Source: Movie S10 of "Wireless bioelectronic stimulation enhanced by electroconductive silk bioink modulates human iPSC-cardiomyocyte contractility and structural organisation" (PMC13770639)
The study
The authors make printable, electrically conductive hydrogels from silk fibroin and the polymer PEDOT:PSS, and test them as a surface for heart muscle cells derived from human induced pluripotent stem cells (SFCi55 line), with or without wireless electrical stimulation (WES) delivered through the dish bottom.

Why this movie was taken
It is the unstimulated condition on SF6PP12 (6 wt% silk, 0.12 wt% PEDOT:PSS, the lower of two contents), one of four conditions filmed. Cells were seeded on the gel surface and imaged live on day 8, in regions chosen for spontaneous beating. Green is Cal-520 AM, a dye that brightens when calcium inside cells rises. Single panel, inverted epifluorescence microscope. Frame interval, playback speed and a scale bar are not given for this file. The "VEED" mark is from video-editing software.

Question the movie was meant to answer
How does calcium signal behave over time in different parts of the field without stimulation, and how are the parts related in timing?

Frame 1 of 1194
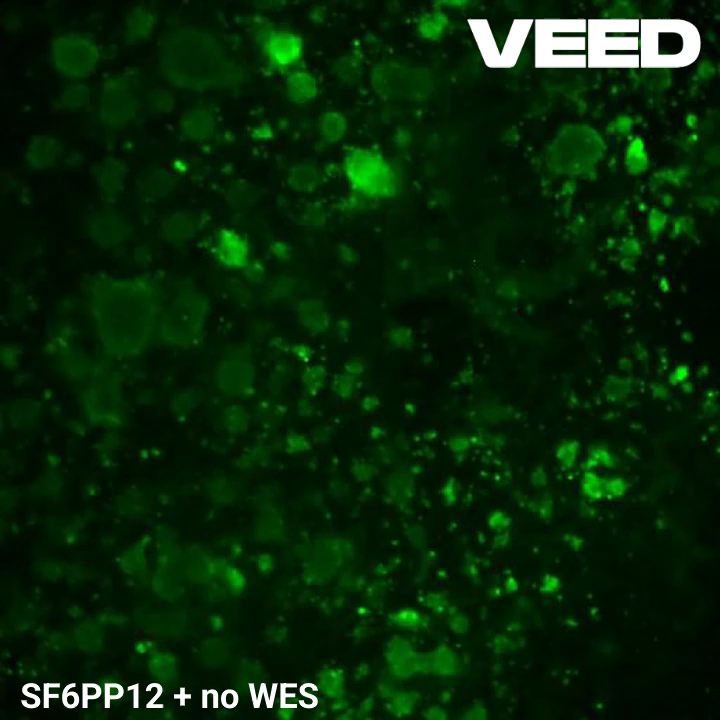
The cells here are human iPSC-derived cardiomyocytes, eight days on a soft silk/PEDOT:PSS gel and left to pace themselves. In such cells, known from other work, a spontaneous depolarisation opens L-type calcium channels, the entering calcium triggers further release from the sarcoplasmic reticulum through ryanodine receptors, and the rise drives contraction before SERCA and the sodium-calcium exchanger clear it. Gap junctions can pass the depolarisation between neighbours, so a well-coupled sheet flashes almost together, while poorly coupled islands keep their own rhythms. Without stimulation, the movie asks which of these the lower-PEDOT:PSS gel supports; the gel's conductivity might help link islands, but that is untested here.

At this moment the cells form a patchy population rather than a visible continuous, aligned sheet: many are rounded, faintly Cal-520-positive bodies, with a few much brighter cells or small clusters and many small puncta, probably cell fragments or compartmentalised dye. The dim cells are probably near resting calcium. The bright ones could be in mid-transient, or could be overloaded, dying or simply richer in dye, since Cal-520 is not ratiometric. The dark stretches between them may hold poorly loaded or out-of-focus cells, or bare gel. One frame cannot show beating; only repeated rise and fall will identify active cells.

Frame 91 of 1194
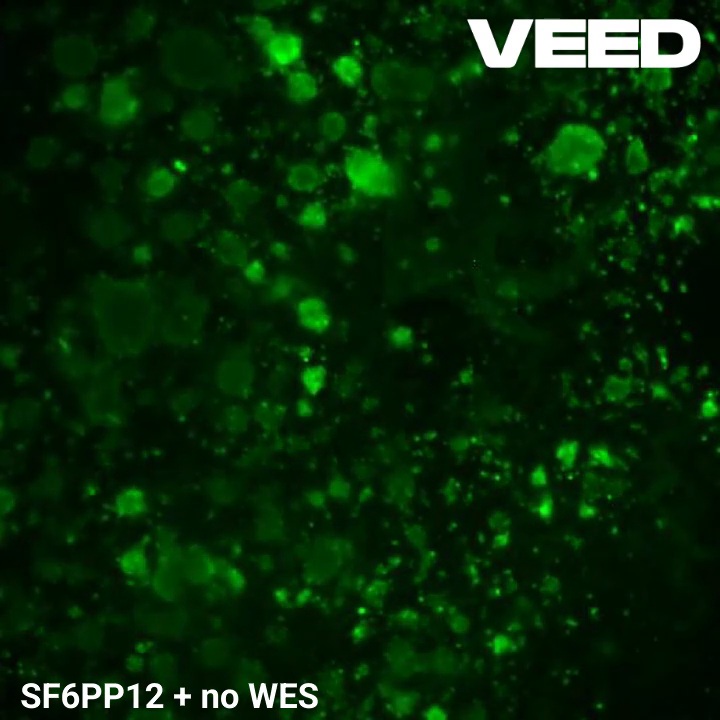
The cells are calcium-active but largely out of step, each rising and falling on its own schedule. The large bright cell or small cluster near the upper centre dims over the first part of the interval and then brightens again, so its signal was a calcium transient and not only heavy dye loading. The bright cell below it fades without recovering yet. Meanwhile, different neighbours peak at different moments, and the large round cell on the upper right brightens only at the end. Several cells jump within one sampling step and fade over several, fitting rapid calcium release followed by slower SERCA and exchanger clearance.

A clump in the lower left brightens together midway, suggesting local coupling, but no wavefront crosses the field. Gap-junction contact between these separated, rounded cells is probably sparse. The topmost bright cell stays bright throughout, so it may be dye-rich or overloaded. The upper-centre cell's edge also draws in by a few percent as its calcium rises, so this transient probably drives contraction, though the changing brightness makes its edge hard to place exactly. Without a frame interval, the beat rate stays unknown.

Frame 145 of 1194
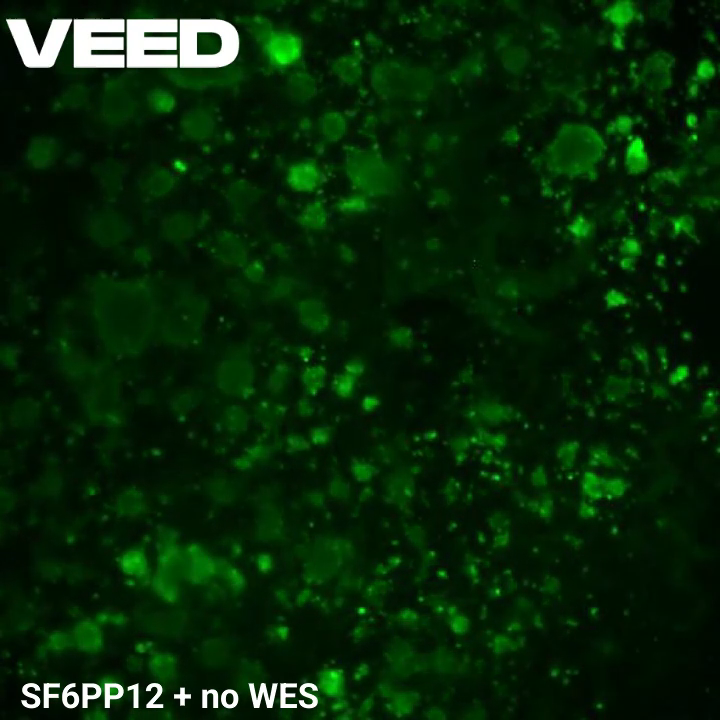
The cells keep firing in small, staggered groups, and no single pacemaker appears to command the field. The large round cell on the upper right, already rising, peaks early and then declines through the rest of the interval. A large, previously dim cell near the top left switches on within one sampling step at about the same time, so a cell that looked quiet was excitable. With no lit path between these two, their near-match could be coincidence. The upper-centre cell only decays. This sharp rise and long fall again fit fast calcium release followed by slower removal.

The lower-left clump fades and then brightens together again at the end, its second shared rise, which strengthens the case for local coupling, probably through gap junctions. Cells just below it lit up earlier; conduction between the groups is possible but unproven. Small cells right of centre and along the right side fire at still other times. The topmost cell remains bright, consistent with heavy dye loading or calcium overload.

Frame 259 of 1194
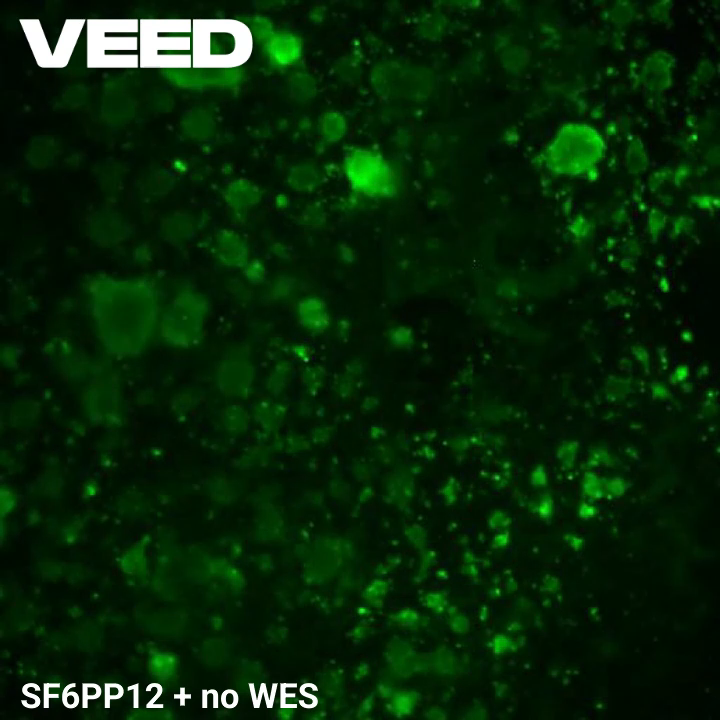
The cells keep pacing themselves, and several now repeat their transients, as expected of automatic firing rather than one-off calcium release. The upper-centre cell fires early, decays over most of the interval and fires again at the end, about 88 frames after its previous firing, the same spacing as before. The round cell just above it leads it both times, by about 12 frames and then by about 24, so these two drift in phase and are probably not tightly coupled. The small cell on its left joins only the first round.

Contact does seem to matter in places. Two large adjoining cells at the left rise together at the end, as do paired cells near the bottom earlier, fitting local gap-junction coupling. The lower-left clump fades, and later only its left member brightens, about 70 frames after its previous rise, as that one followed the one before. The left member may therefore keep its own rhythm, beside a centre that rises as a unit.

The large upper-right and top-left cells again rise at about the same time. This repeat weakens coincidence slightly, but similar intrinsic periods could explain it as well as a hidden connection. No field-wide wave appears.

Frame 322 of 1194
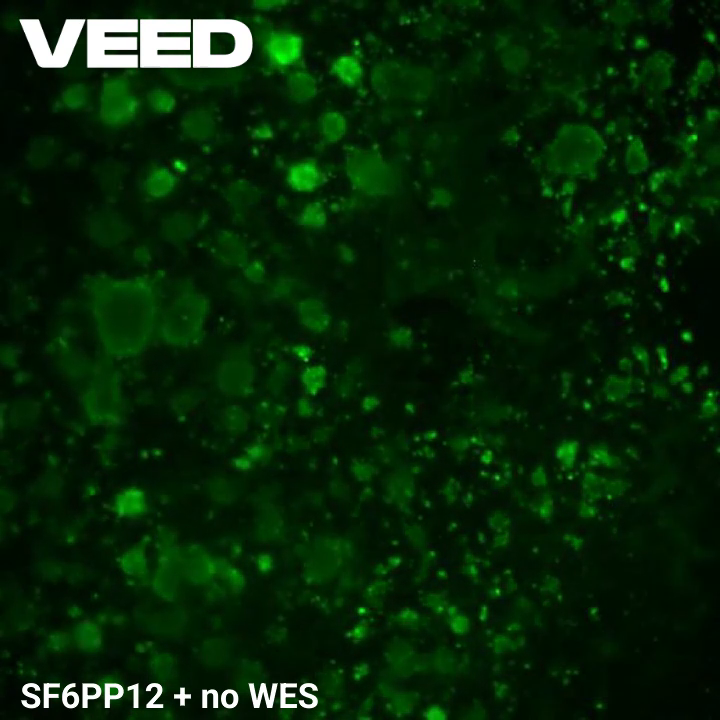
The cells continue to fire in local groups, with contact sometimes sharing a transient but never recruiting the whole field. The two large adjoining cells at the left peak together, along with the cell just below them and a small one further right, then fade together slowly. Gap-junction coupling probably joins the touching cells; the more distant one may simply coincide.

The lower-left clump stays quiet, then its central members and its left member rise together within one sampling step. The left member has kept an interval of about 70 frames, including one firing alone, while the centre has skipped a turn. This shared rise may therefore be two separate rhythms coinciding, although intermittent coupling is not excluded.

The small cell left of the upper-centre cell fires while that larger neighbour is still decaying. It last fired about 170 frames earlier, nearly twice the larger cell's interval of about 88, so it probably has its own, slower rhythm. The round cell above fires at yet another moment.

Near the upper left, one cell rises before its neighbour to the left, and other nearby cells start at various moments. Slow local spread is possible, but independent pacing explains the scatter equally well.

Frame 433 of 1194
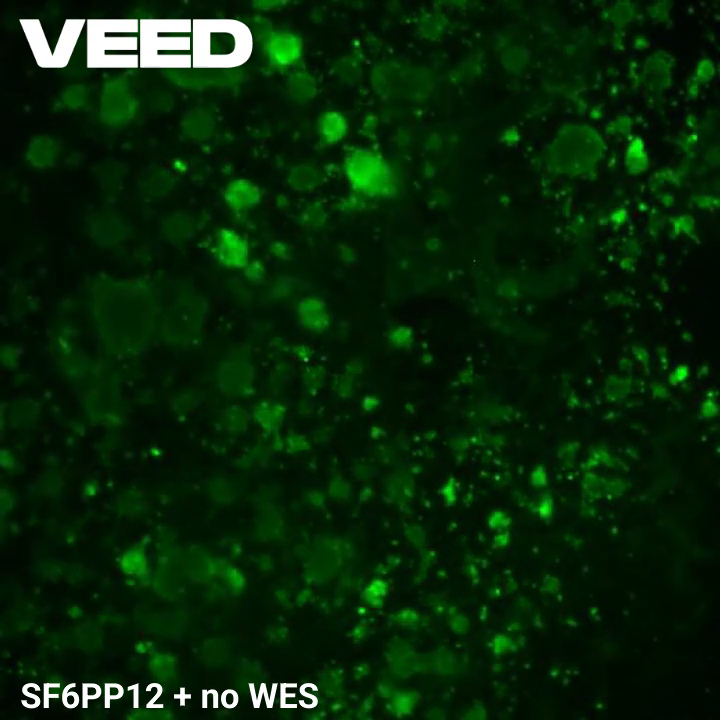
The cells keep pacing themselves, and coordination still ends at small neighbourhoods. The large upper-centre cell fires soon after the start, decays and fires again at the end, holding its interval near 90 frames. Its small left-hand neighbour only decays and stays dim through both transients, as its slower rhythm would allow, so the large cell does not drive it.

Near the end, three cells to the lower left, the round cell above and the upper-centre cell brighten one after another within about 16 frames: two of the three first, then the round cell and the upper-centre cell, then the lowest. Weak coupling through dim cells could recruit such a group, but so could chance overlap of independent rhythms.

The upper-right cell fires well before the large top-left cell, breaking their earlier pairing and weakening the hidden-connection idea. Touching cells remain the best-matched: the bottom pair rises and fades together. In the lower-left clump, the left member fires first, the centre follows about 30 frames later as a unit, and the left member then fires alone again, fitting two rhythms side by side. The adjoining cells at the left stay quiet.

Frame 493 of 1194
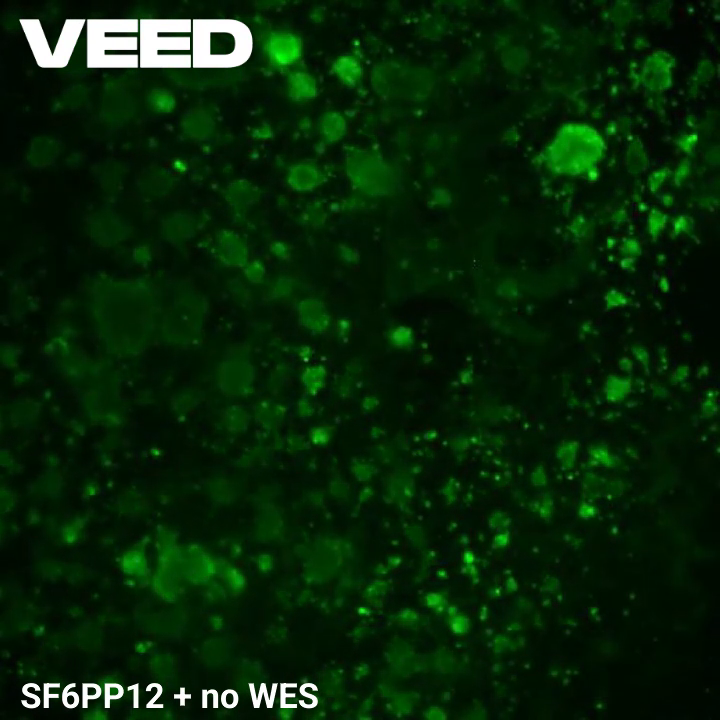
The cells keep firing locally and in sequence, not as one sheet. The whole field, background included, brightens for an instant near frame 449, but it is normal again straight after, far faster than any transient here decays. That is an exposure or display jump, not a field-wide beat.

As the upper-centre group recovers, activity appears further down: the lowest of its three partner cells peaks, and a cell just below that has switched on about 10 frames after it. The delay between these two was 14 and 24 frames in earlier rounds, which looks more like two close rhythms than a fixed relay, though slow recruitment remains possible.

The small left-hand neighbour fires while the upper-centre cell is already decaying, so it is excitable but not tightly locked to it. The lower-left clump's left member fades first, then the central members rise together within one step, repeating the mismatch inside that clump.

The upper-right cell stays dim until near the end, then fires abruptly. Three small cells near the topmost cell light up at about the same time, but with no visible link their match may be chance. The adjoining cells at the left remain quiet.

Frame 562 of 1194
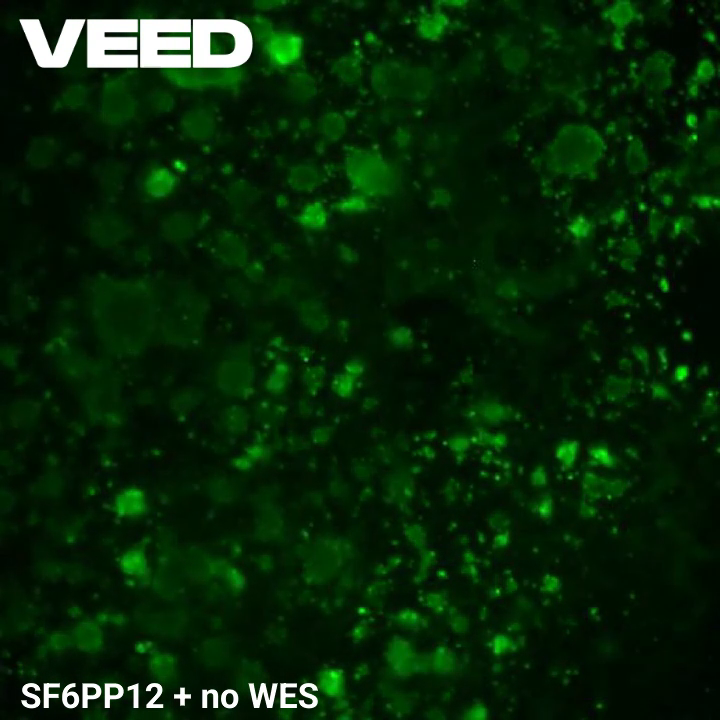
The cells still pace themselves in scattered neighbourhoods, and this round changes which ones fire together. The upper-right cell stays high briefly and then clears its calcium over the rest of the interval. The large top-left cell fires only near the end, so the two are again far apart in time and probably independent.

The upper-centre cell fires abruptly midway, and two small cells just below it follow about one sampling step later and stay lit as it decays. Recruitment through contact or a slow calcium wave could explain this. The round cell above it, which seemed to join its group earlier, now fires well before it, weakening the idea of a stable coupled group.

The lower-left clump fades, then only its left member brightens, shortly after a cell just above it. The left member is simply due, about 66 frames after its last firing, and in earlier rounds it fired without that neighbour, so the match is probably chance. The bottom pair again rises together, still consistent with gap-junction coupling, while the adjoining left cells remain quiet.

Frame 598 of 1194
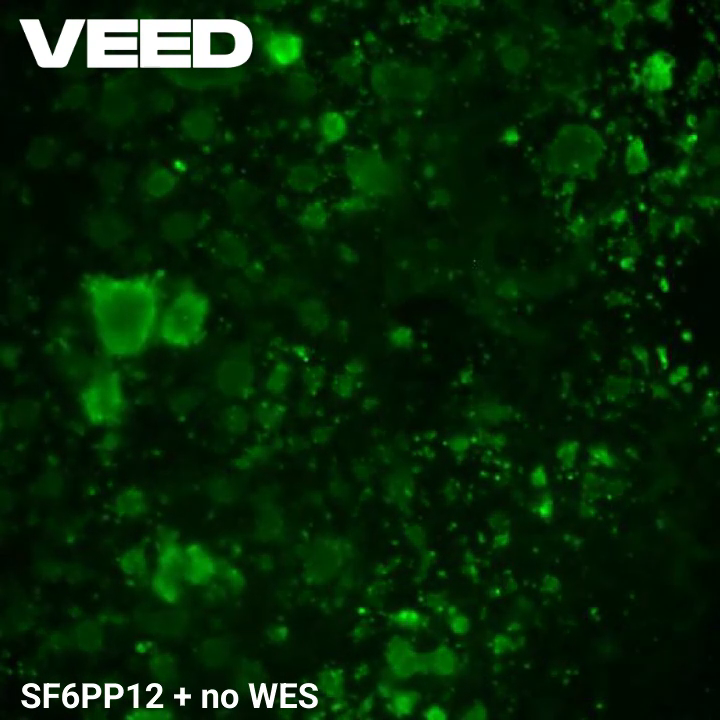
The left-hand adjoining cells break their long silence and fire as a unit again, so they had kept a slow rhythm and had not lost excitability. Both rise from near rest at the same moment, and the cell just below them follows within about two frames. This is the same trio as before, which strengthens local gap-junction coupling. Their calcium climbs from 10 to 90% of peak in about 12 to 14 frames, much like the far more frequent upper-centre cell, so release is not unusually slow; only the wait between firings is long. As calcium rises, the largest of the three draws its edges inward, shrinking in radius by about 4 to 5%, which fits contraction.

The lower-left clump splits again: its left member only decays, while the central members switch on late and brighten further. Left-then-centre has now occurred more than once, fitting delayed, weak conduction or two nearby rhythms.

The round cell above the upper-centre cell fires with the left trio, probably by chance, while the upper-centre cell merely recovers. Near the upper right, a small cell fires, then one above it about 12 frames later, yet the large cell beside them stays dim. Proximity alone does not ensure recruitment.

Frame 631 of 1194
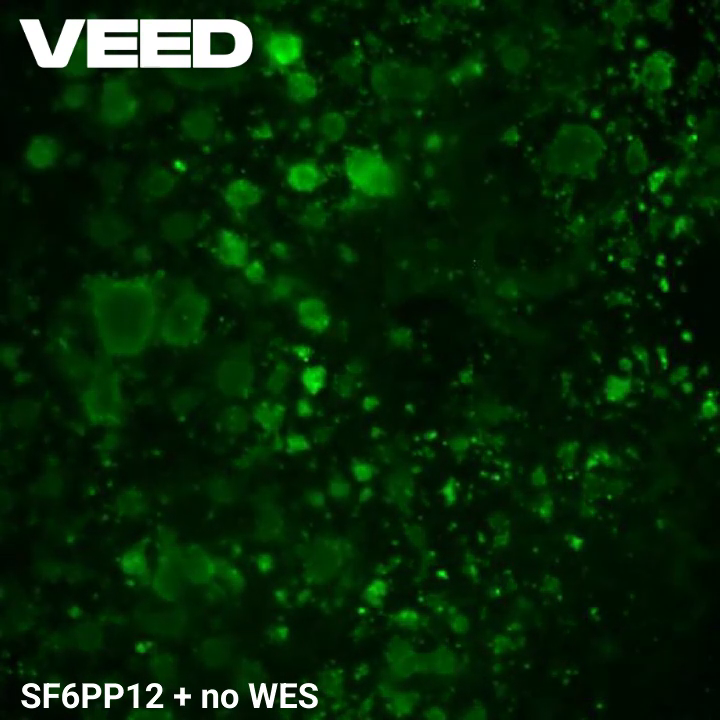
The cells start another round of local firing, this time along a loose chain running down from the upper-centre cell, while the left trio clears its calcium together in a slow shared decay. Three cells to the lower left of the upper-centre cell brighten first, within one sampling step. The upper-centre cell begins a step later and peaks after another, so it follows its former partners and is unlikely to be their fixed pacemaker.

Its small left-hand neighbour now rises with it, fitting intermittent coupling or drifting rhythms. The cell below the chain's lowest member again fires after it, this time about three steps later, so slow recruitment remains possible. Yet a cell right next to an early responder lights only at the end, arguing against a simple wave passing from neighbour to neighbour.

The lower-left clump's left member again rises alone as the centre fades, and a top-left cell fires late while the upper-right cell stays dim. Control remains local.

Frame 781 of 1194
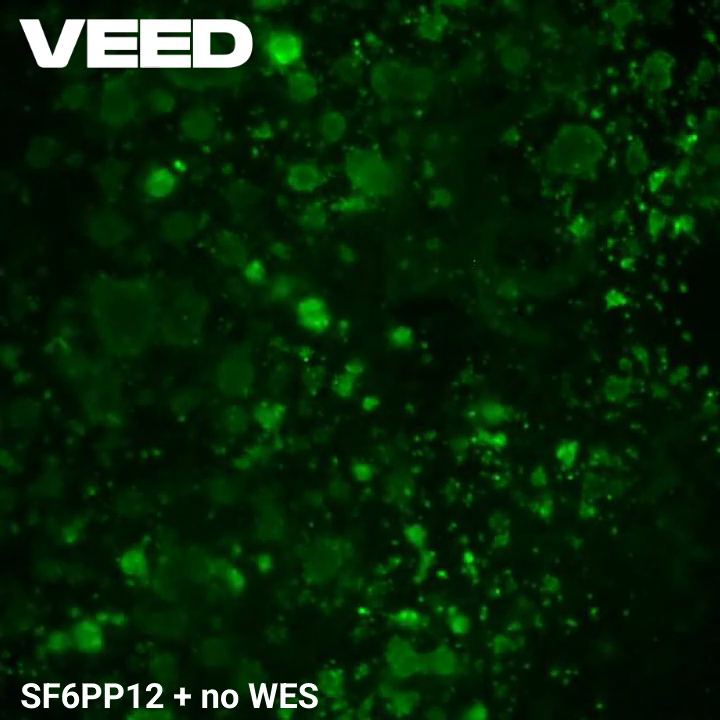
The cells still pace themselves locally, and neighbours that fire together once often separate the next time. The large upper-right cell fires abruptly with the small cell on its right, then clears slowly; that small cell recovers and fires again while the large one stays low. The small cell has kept an interval of 70 to 76 frames since the start, whatever its large neighbour does, so their match is probably two rhythms crossing.

A small cell below the upper-centre cell's left neighbour fires first. One sampling step later the upper-centre cell, that neighbour and the round cell above rise, and an elongated cell just below follows. The upper-centre cell and its neighbour have now co-fired in two successive rounds. Weak gap-junction coupling could do this, but earlier rounds missed by about 16 to 45 frames.

The lower-left clump's centre rises, its left member follows about 16 frames later and then fires again alone. The bottom pair fires together once more. At the end the chain's lowest partner fires with two small cells that reach up and left from it, all within about four frames, as in every round so far. This row is tightly linked, while the larger former partners beyond it stay dim. The left trio has returned to rest.

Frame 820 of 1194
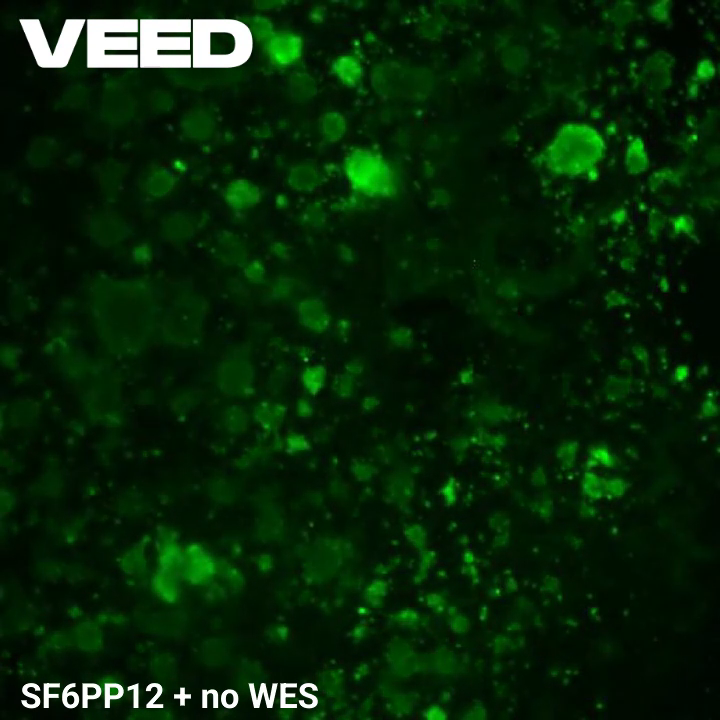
The cells keep pacing themselves, and partnerships that looked promising last time partly dissolve. The upper-centre cell finishes clearing calcium, then fires late, while its small left-hand neighbour stays dim. The round cell above them had already fired early and was decaying. Their last shared round therefore looks like intermittent coupling or chance overlap, not a stable unit.

The upper-right cell rises from 10 to 90% of peak in about 12 frames and to the same height as in its earlier firings, so its calcium release is reproducible from beat to beat; only its intervals vary, from about 108 to 164 frames. The small cell on its right switches on within a few frames of it and is already fading by the end. That small cell is simply due on its own steady interval, so a second joint firing is weak evidence for contact-mediated coupling.

The lower-left clump repeats its left-then-centre order: the left member fades before the central members rise together. A small group toward the lower right also fires jointly, while the bottom pair fades and the left trio rests. No field-wide wave links these events.

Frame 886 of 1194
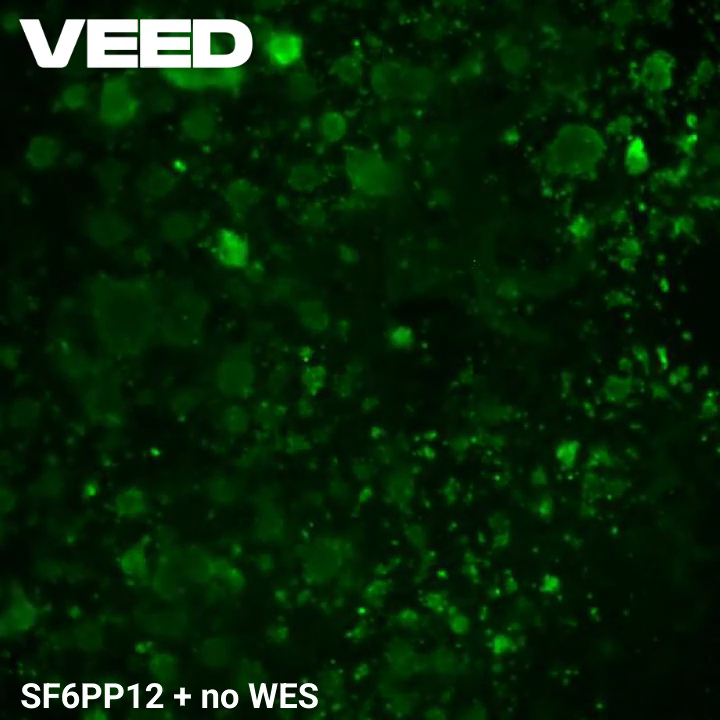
The cells are mostly in the recovery phase, while smaller cells around them start transients at scattered times. The upper-centre and upper-right cells clear their calcium together over about four sampling steps, fitting gradual SERCA and exchanger removal. The small cell right of the upper-right cell fades too, then fires abruptly at the end, on its usual interval of just over 70 frames, while its large neighbour stays low. This favours independent pacing, unless the large cell is still refractory.

The lower-left clump's centre decays as its left member and a cell on its right edge brighten midway. A cell just above the clump rose about 20 frames before the left member. It fires once for every three or four firings of that member, at changing intervals from it, so it is probably not its trigger.

The large top-left cell and the round cell to its lower left later switch on within about four frames of each other. In earlier rounds they were about 15 to 45 frames apart and in either order, so this match is probably chance. The round cell above the upper-centre cell fires while that cell decays, again out of phase. The left trio stays at rest, and no field-wide wave appears.

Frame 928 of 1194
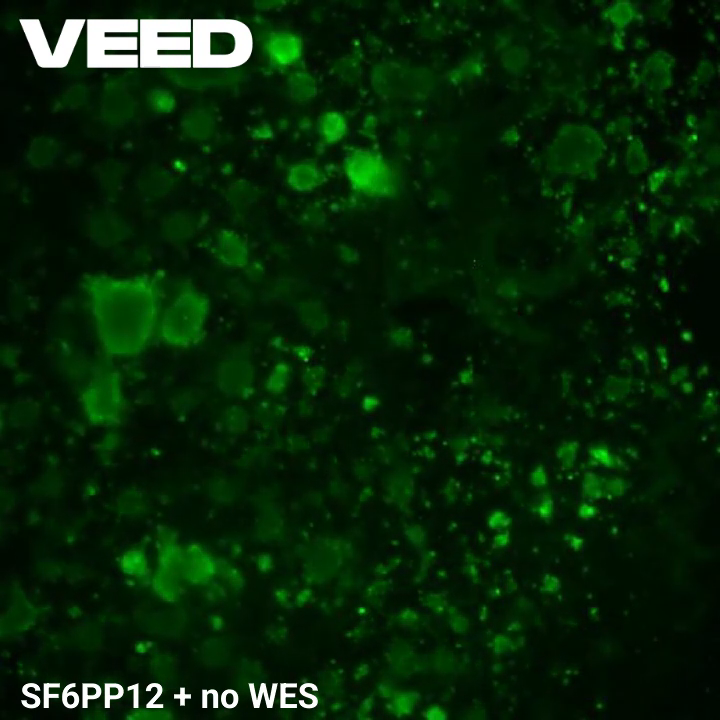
The left trio fires for the third time, and its spacing now looks regular. Its earlier firings began near frames 259 and 580 and this one begins near frame 900, so this group probably follows its own slow pacemaker rhythm with a period of about 320 frames. The two adjoining cells start together, and the cell below lags them by two frames or less, as it did in both earlier firings. That small, repeated delay fits gap-junction spread within the group. The large cell again draws in its edges by a few percent, so the calcium rise probably drives contraction, and all three then begin the same slow decay.

The lower-left clump's central members rise first and its left member follows a few frames later, so the left-then-centre order is not a fixed conduction direction.

The upper-centre cell's small left neighbour fires early and is already decaying when the upper-centre cell fires abruptly at the end. The round cell above rises faintly a step before. The upper-right cell stays at rest although its small neighbour has just fired. Rhythms remain local.

